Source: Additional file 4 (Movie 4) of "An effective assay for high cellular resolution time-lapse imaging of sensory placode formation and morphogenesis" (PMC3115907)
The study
The authors culture transverse slices of chick embryo head in collagen and film them, to follow the cells of the trigeminal ophthalmic placode, a region of surface ectoderm that gives rise to sensory neurons.

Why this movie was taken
It is part of the description of cell division in this tissue, in unperturbed slices (about stages 13-14). The surface ectoderm was electroporated in ovo with membrane GFP (green, cell outline and processes) and H2B-RFP (red, chromatin). Both placode and non-placode ectoderm cells are labelled and cannot be told apart within the ectoderm. Single merged panel; ecto, ectoderm; mes, mesenchyme; the dotted white line is the basal edge of the ectoderm. Yellow and blue arrows and dotted outlines, where present, are added by the authors to mark cells of interest; annotations are not in every frame. Widefield, 20x, projection of a 45 µm z-stack, one every 3 min for 336 min, played at 7.5 fps. No scale bar or clock is visible in the first and last frames.

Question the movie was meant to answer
Where and when do labelled cells divide, if they do, and how do they move relative to the ectoderm and mesenchyme?

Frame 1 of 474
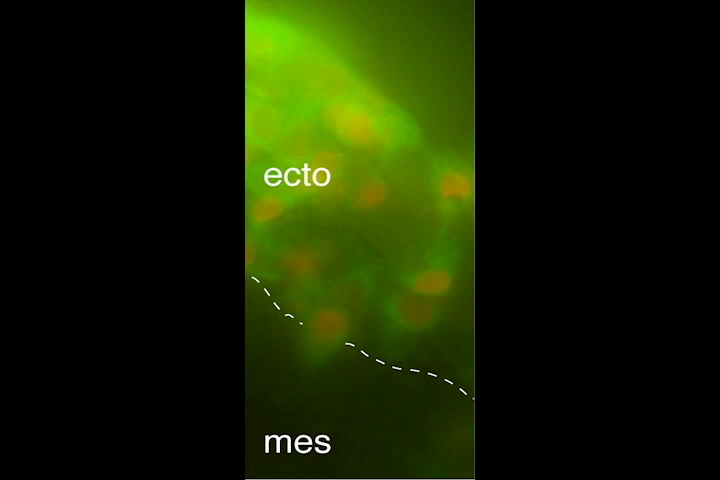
The ectoderm here is an epithelial sheet on the side of the chick head. Its free apical surface faces the medium, its basal surface lies along the dotted line, and beneath it is the mesenchyme, which in the embryo includes cranial neural crest. Within this ectoderm, ophthalmic placode cells become sensory neuroblasts, and earlier work shows them leaving through the basal lamina to help build the trigeminal ganglion. In comparable pseudostratified epithelia, nuclei travel along the apicobasal axis with the cell cycle and cells round up to divide at the apical surface. The film can test whether that holds here, and whether cells divide before, during or after leaving.

At the start, H2B-RFP nuclei sit at many depths, from just under the apical edge to the basal margin, as expected if nuclei are staggered, though the thick projection also overlaps cells. They are smooth ovals with diffuse chromatin, so most are probably in interphase; I see no clear metaphase plate or separating chromatid pair. Membrane GFP is densest apically, where outlines merge. One basal cell sits in a gap in the dotted line, its membrane signal reaching toward the mesenchyme; it may be starting to exit, or simply have a basal foot there. The mesenchyme holds almost no labelled cells, so later arrivals probably came from the ectoderm.

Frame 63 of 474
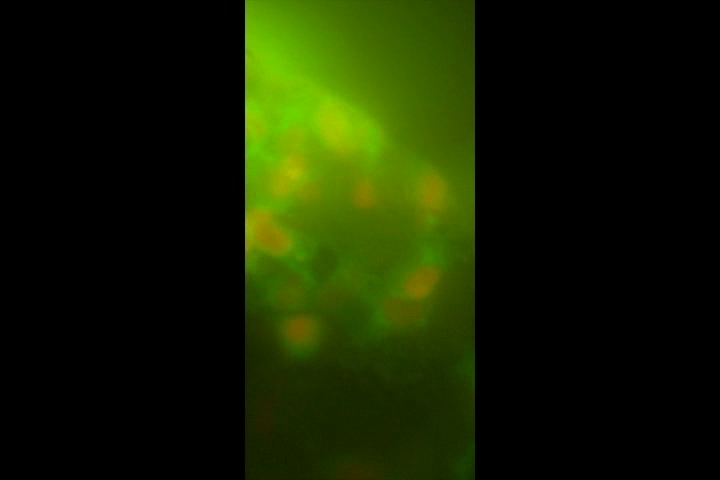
No labelled cell clearly divides over about 27 minutes, but some change position within the ectoderm. The basal cell moves about half a nuclear diameter along the basal margin relative to its neighbours, toward where its process pointed, and that process shortens into a rounder membrane outline. It may have used the process for traction, though a foot tilting out of focus is possible. It has not clearly entered the mesenchyme.

Deeper in the ectoderm, two nuclei end up side by side. They were separate at the start, so this is convergence, not a daughter pair. A nucleus at mid-depth turns brighter and uneven, perhaps from chromatin condensing or from a focus change. The nucleus near the apical edge stays there undivided, so apical position alone does not signal mitosis.

Faint label now reaches the edges of the mesenchymal area, so I would qualify my earlier inference: cells there could come from beyond this field, not only from the ectoderm in view.

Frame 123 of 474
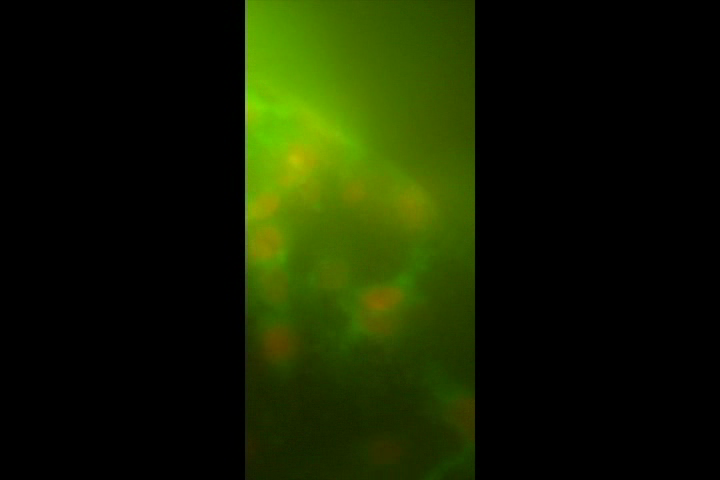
Still no labelled cell visibly divides over these 40 minutes or so, while the ectoderm keeps rearranging. Two deep nuclei shift together along the basal side, beyond the slice's general drift, and the brighter one turns to lie parallel to its partner. They keep contact, as if the cells adhere or share a path. In another closely apposed pair, the nuclei slide apart, but both stay large and smooth with no preceding plate, so this looks like neighbours exchanging positions, not anaphase. One faint nucleus seems to move apically by less than a nuclear diameter, consistent with interkinetic migration, though dim enough that focus could explain it. The basal cell shifts slightly deeper, but I cannot confirm exit.

The large subapical nucleus loses definition without condensing, either flattening or leaving focus.

In the mesenchyme, a labelled cell enters from beyond the field with a process toward the ectoderm. This supports an outside source for some mesenchymal cells, although drift probably helped bring it into view.

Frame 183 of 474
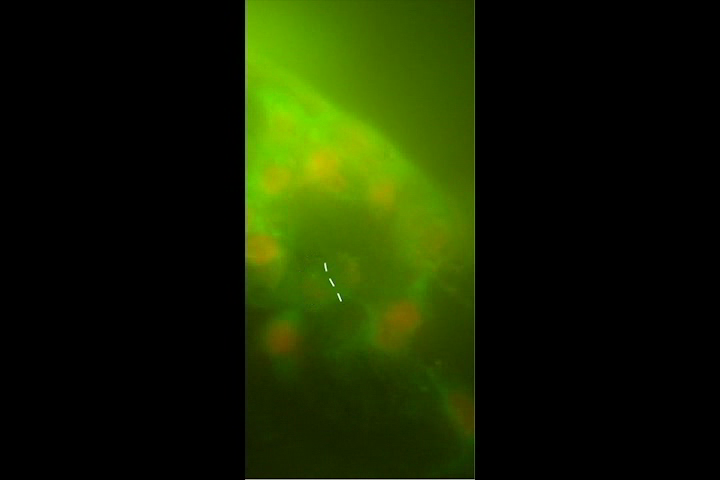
A faint, deep cell divides, the first mitosis in the film, reasonably clear despite its dim label. Its H2B-RFP is one smooth, broad patch at first, the shape the authors outline about midway through the interval. The chromatin then turns uneven and narrows into a short oblique band, a plausible metaphase plate, for about 10 minutes. Within the next 3-minute image two masses flank the authors' dashed line, as expected at anaphase.

The cell divides about four nuclear diameters from the free surface, so the apical rule does not hold for it. Without the basal line here, I cannot tell whether it is a deep ectoderm cell or one already in the mesenchyme. The daughters separate on an oblique axis, steep to the surface, so one lies nearer to it.

The superficial ectodermal nuclei shift about one diameter along the sheet while some deeper cells hardly move, suggesting sliding or bending of the epithelium. The deep pair swings round together, undivided. The mesenchymal cell keeps its process toward the ectoderm without advancing.

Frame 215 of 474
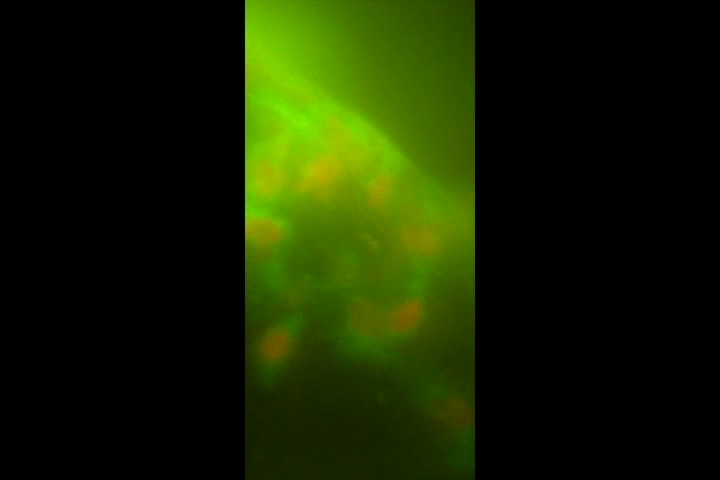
The first division is now complete. The authors outline two separate daughters, each with faint H2B-RFP, within about 3 minutes of the last note. Both nuclei stay near where they formed, about a nuclear diameter apart, growing broader and dimmer over the next 25 minutes as chromatin decondenses or focus softens. Neither leaves or divides again in this interval.

The deep pair comes apart over about 27 minutes. The brighter nucleus stays put and narrows, while its fainter partner slides sideways by nearly a nuclear diameter and ends broad and dim inside a wide membrane outline. They were already two nuclei, so this is neighbours loosening contact, not anaphase. The authors outline the fainter cell, perhaps because it is about to divide. Its spread could be early mitotic swelling, but I see no plate or separated chromatids, and defocus could look similar.

The basal cell elongates and extends membrane from both ends, one toward the ectoderm and one deeper. This bipolar shape suits a cell migrating or pulling away, yet its nucleus advances only slightly.

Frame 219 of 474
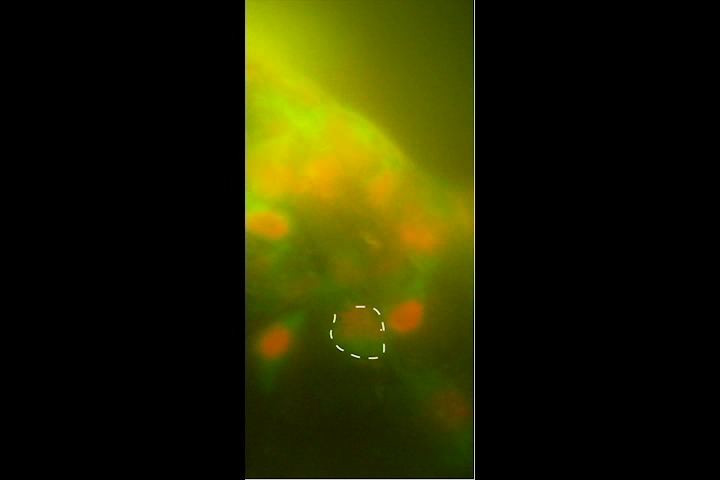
The outlined cell still looks like a rounded cell that has not yet divided. Within one roughly 3-minute imaging interval, its H2B-RFP remains a single broad, dim patch in the half of the cell nearer the ectoderm, and membrane GFP fills the deeper half. The patch looks mottled where it was smooth, which could be early chromatin condensation, although this image is brightened. A large, rounded outline with no process would suit a cell entering mitosis, and the authors' dashed line suggests they are following it for that reason. There is no compact plate or paired masses, so a broad interphase cell remains possible.

Its brighter neighbour stays a smooth, undivided oval.

H2B-RFP brightens in every nucleus and in the cell-free medium too, so this is an imaging change, not chromatin condensation everywhere. The first division's daughters are still present between the surface layer and the deep pair, the one nearer the surface distinct and the other blurred among faint neighbours; neither is dividing.

The basal cell keeps its bipolar shape and barely moves.

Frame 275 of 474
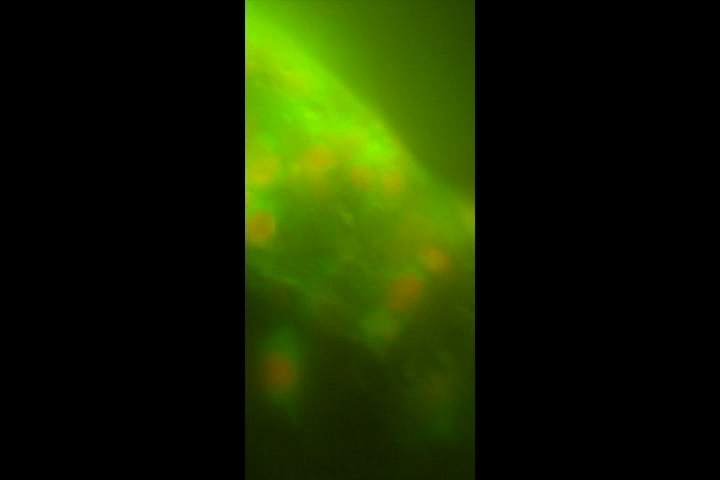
The outlined deep cell divides, the clearest mitosis so far. Within about 3 minutes its H2B-RFP condenses into an uneven arc in a rounded membrane outline. The arc tightens into a narrow band, consistent with a metaphase plate, and swings through more than a right angle over some 12 minutes, so the spindle probably rotates. About 3 minutes later two masses flank the authors' upright line, and 3 minutes after that the authors outline two daughters. They separate obliquely, roughly 40 degrees to the free surface. This is a second division far from the apical surface, though tissue identity is uncertain without the basal line. One daughter re-forms a dim nucleus below the bright, undivided neighbour; the other stays at the tissue margin for about 20 minutes, then blurs.

Of the first division's daughters, the one nearer the surface stays in place, undivided, until it fades.

The basal cell moves deeper while its neighbours shift toward the surface, opening a gap of about a nuclear diameter. It keeps a process toward the ectoderm, so it is probably detaching, without visibly dividing. Another nucleus moves deeper and reaches the bright neighbour, perhaps along the membrane strand seen between them.

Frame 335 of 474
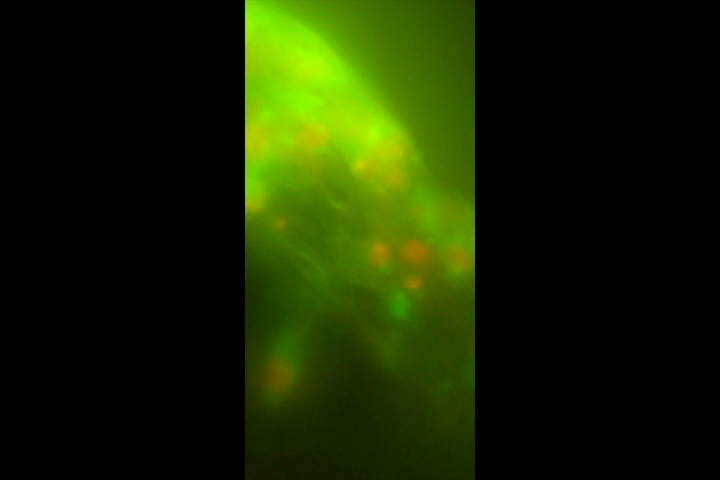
The deep group reorganises abruptly, with one probable division and two nuclei breaking up. The bright neighbour's nucleus becomes two-lobed beside a rounded, membrane-GFP-rich body, splits into unequal masses with tiny specks, regroups, then separates for good within about 9 minutes. The authors' arrows suggest they read mitosis and follow the larger mass. An early split that re-joins, specks and no plate fit apoptotic fragmentation better. The smaller mass stays condensed. The two briefly touch again near the end.

A faint nucleus that the authors mark at the mesenchymal edge rounds up, becomes a narrow bar along the basal margin for about 10 minutes, then in one interval gives two masses more than a nuclear diameter apart, above and below the bar. Though dim, this is probably a division; the mass on the ectodermal side lasts about 15 minutes.

The second division's daughter in the deep group stays basal and undivided.

At the opposite side of the ectoderm, a large smooth nucleus breaks into several lumps over about 35 minutes and sheds a compact piece, as in apoptosis.

The detaching basal cell barely advances its nucleus while its process toward the ectoderm lengthens and narrows, as if still tethered.

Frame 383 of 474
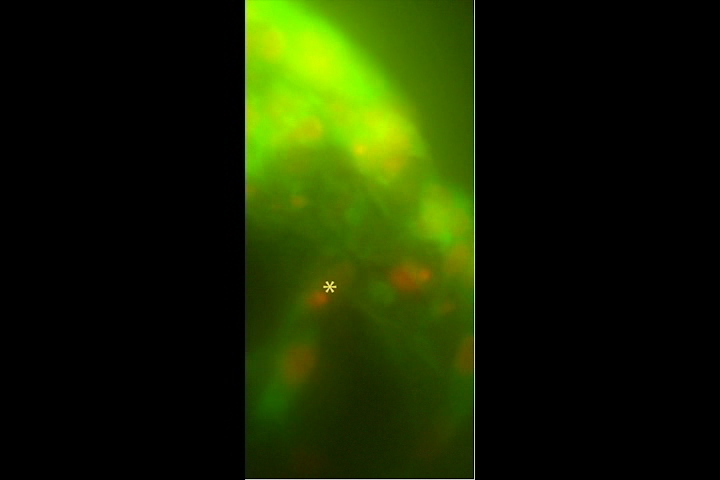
A deep ectoderm cell leaves through a break in the basal edge, the clearest exit so far. Traced back, it carries what is probably the larger mass the authors followed after the split. That bright compact H2B-RFP shifts back and forth beside the large neighbour; a dimmer oval body soon becomes separable from it, sharing its membrane-GFP outline. In roughly 18 minutes after the authors arrow the cell, the bright part travels basally, elongates within the gap in their dashed line, then emerges, with the dim body trailing through. This suggests squeezing through a narrow opening: either one nucleus with a condensed front, or a living nucleus behind a swallowed chromatin fragment. It emerges alongside the earlier basal cell's process, so the two may share an exit route.

The line places the basal cell in the mesenchyme, still undivided, and the deep group inside the ectoderm, so the earlier deep divisions were probably basal ectodermal ones.

The smaller compact mass stays condensed for over 30 minutes, with a fragment nearby, which favours apoptosis. It ends against the large nucleus, possibly being engulfed or merely overlapping. Across the ectoderm, the fragmented nucleus is reduced to small condensed pieces.

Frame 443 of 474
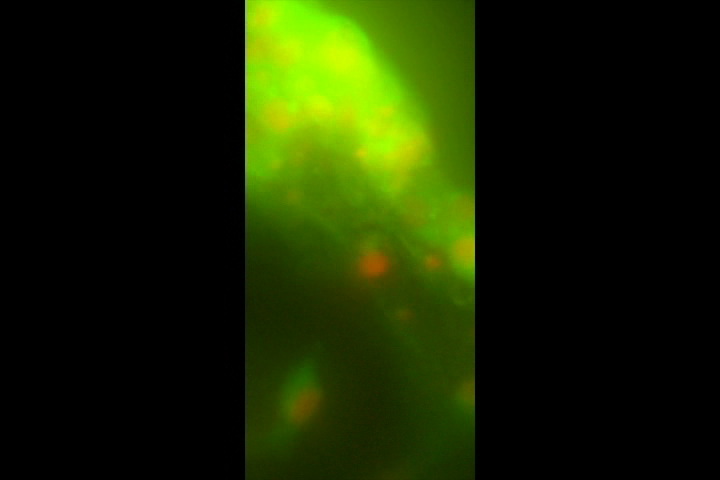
The exiting cell completes its escape and migrates away quickly. Its H2B-RFP is a bright compact front with a dim, stretched body still near the gap. Within about 15 minutes of emerging the bright part passes the basal cell, then turns sideways through the mesenchyme and leaves the field less than 10 minutes later. The dim body rounds up as it follows and is gone about a quarter of an hour after that, so it behaves as the cell's main nucleus. A thin membrane-GFP process trails toward the gap and withdraws after it, as expected of a migrating cell releasing its rear attachment.

The basal cell moves about one nuclear diameter deeper and loses its long tether, leaving a short membrane taper toward the ectoderm. It now looks fully detached, still undivided.

The large deep nucleus stays beside the compact mass at first, then over about 15 minutes slides toward the exit region, rounds up and backs up slightly. It may be attempting exit, or moving within the basal ectoderm; nothing shows mitosis. The compact mass stays behind, still condensed, so engulfment by this cell is now unlikely; apoptosis remains plausible.

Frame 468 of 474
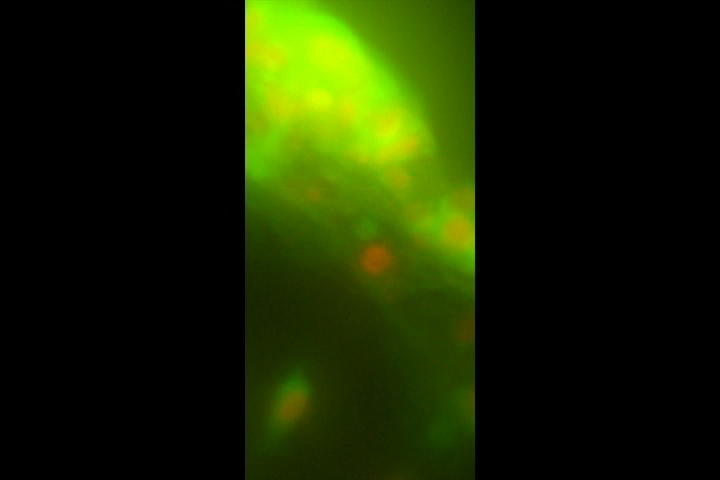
No labelled cell clearly divides over about 18 minutes. The large deep nucleus stays near the exit region, shifting slightly toward the ectoderm and then partly back. It becomes rounder, with uneven H2B-RFP but no plate or paired masses, so it has neither exited nor visibly entered mitosis. Membrane GFP beside it separates into a small patch on the ectodermal side, perhaps a retracted process or a neighbour's fragment.

The compact mass steadily loses H2B-RFP while the bright nuclei nearby remain visible. That fits continued breakdown or clearance of an apoptotic body, though it could also be moving out of focus.

The detached basal cell draws in its remaining taper toward the ectoderm and becomes a short spindle, its nucleus moving only about half a diameter. It has probably released its last attachment and paused, still undivided.

Within the first few minutes, a nucleus becomes distinct just beneath the bright superficial layer, then stays there. It may have moved basally, or been uncovered as the overlying sheet shifted.

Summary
The ectoderm is an epithelium whose cells rearrange, divide and send individuals through its basal edge. For roughly the first two hours, labelled cells mainly shift, pair and slide past one another. At about 120 min a faint deep cell divides. A second deep cell condenses its chromatin at about 153 min, its plate-like band rotates, and two daughters form at about 168-171 min. At about 216 min a faint cell at the mesenchymal edge probably divides: a bar of chromatin gives two separated masses. Between about 195 and 220 min a bright deep nucleus splits unequally, and another across the ectoderm breaks into lumps; both look more like apoptosis, though the authors mark the first as a division.

Cells leave in two ways. One basal cell, already at a gap at the start, lies in the mesenchyme by about 267 min and loses its long tether by about 320 min, ending as a short spindle. Another squeezes through the basal edge at about 270 min, passes the first and leaves sideways. A large deep nucleus stays near the exit region.

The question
Mostly answered. Two divisions are reasonably clear (frames 123 to 183, and 219 to 275) and one is probable (frames 275 to 335). The first two lie deep, the first about four nuclear diameters from the free surface, probably in basal ectoderm; the third is at or just beyond the basal edge. The basal line is absent at those times, so placement is inferred from the line drawn later. I saw no clear apical division, but bright apical membrane GFP could hide one. Daughters of the clear divisions can be followed for about 25 to 70 min; those that stay visible remain near where they formed, undivided. The exiting cell probably carries the larger product of the unequal split, about 50 min after it, though two masses touch at frames 327 to 331 and identities could swap. If that split was a mitosis, a daughter left the ectoderm; if it was death, a survivor left. Labelling cannot say whether these are placode cells.

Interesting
1. Deep mitosis with a rotating plate. Other pseudostratified epithelia usually divide apically, yet companion movies of this paper show one basal division, also with a rotating plate, and one apical division, so depth is not fixed here. Basal cells may have lost apical attachment. Confidence is good for depth, low for cause. Ophthalmic placode neurons are reported to exit the cell cycle before delaminating (PMC9953625), so the dividing cells may be progenitors or non-placode ectoderm. Phospho-histone H3, laminin, an apical junction marker and Pax3 could test this.

2. A shared exit route. The second cell emerges beside the first cell's process. An early leaver may open the basal lamina or guide followers, or both may use an existing weak point. Confidence in the proximity is moderate, in guidance low. Live laminin labelling and laser ablation of the first cell or its process would separate these.

3. Probable death. Two nuclei fragment within about an hour; one compact mass stays condensed for well over an hour, then fades. The leaving cell's bright front could be a swallowed fragment. Confidence is moderate for death, low for engulfment. A live caspase reporter, and checks in unelectroporated and in ovo tissue, would test death and culture damage.

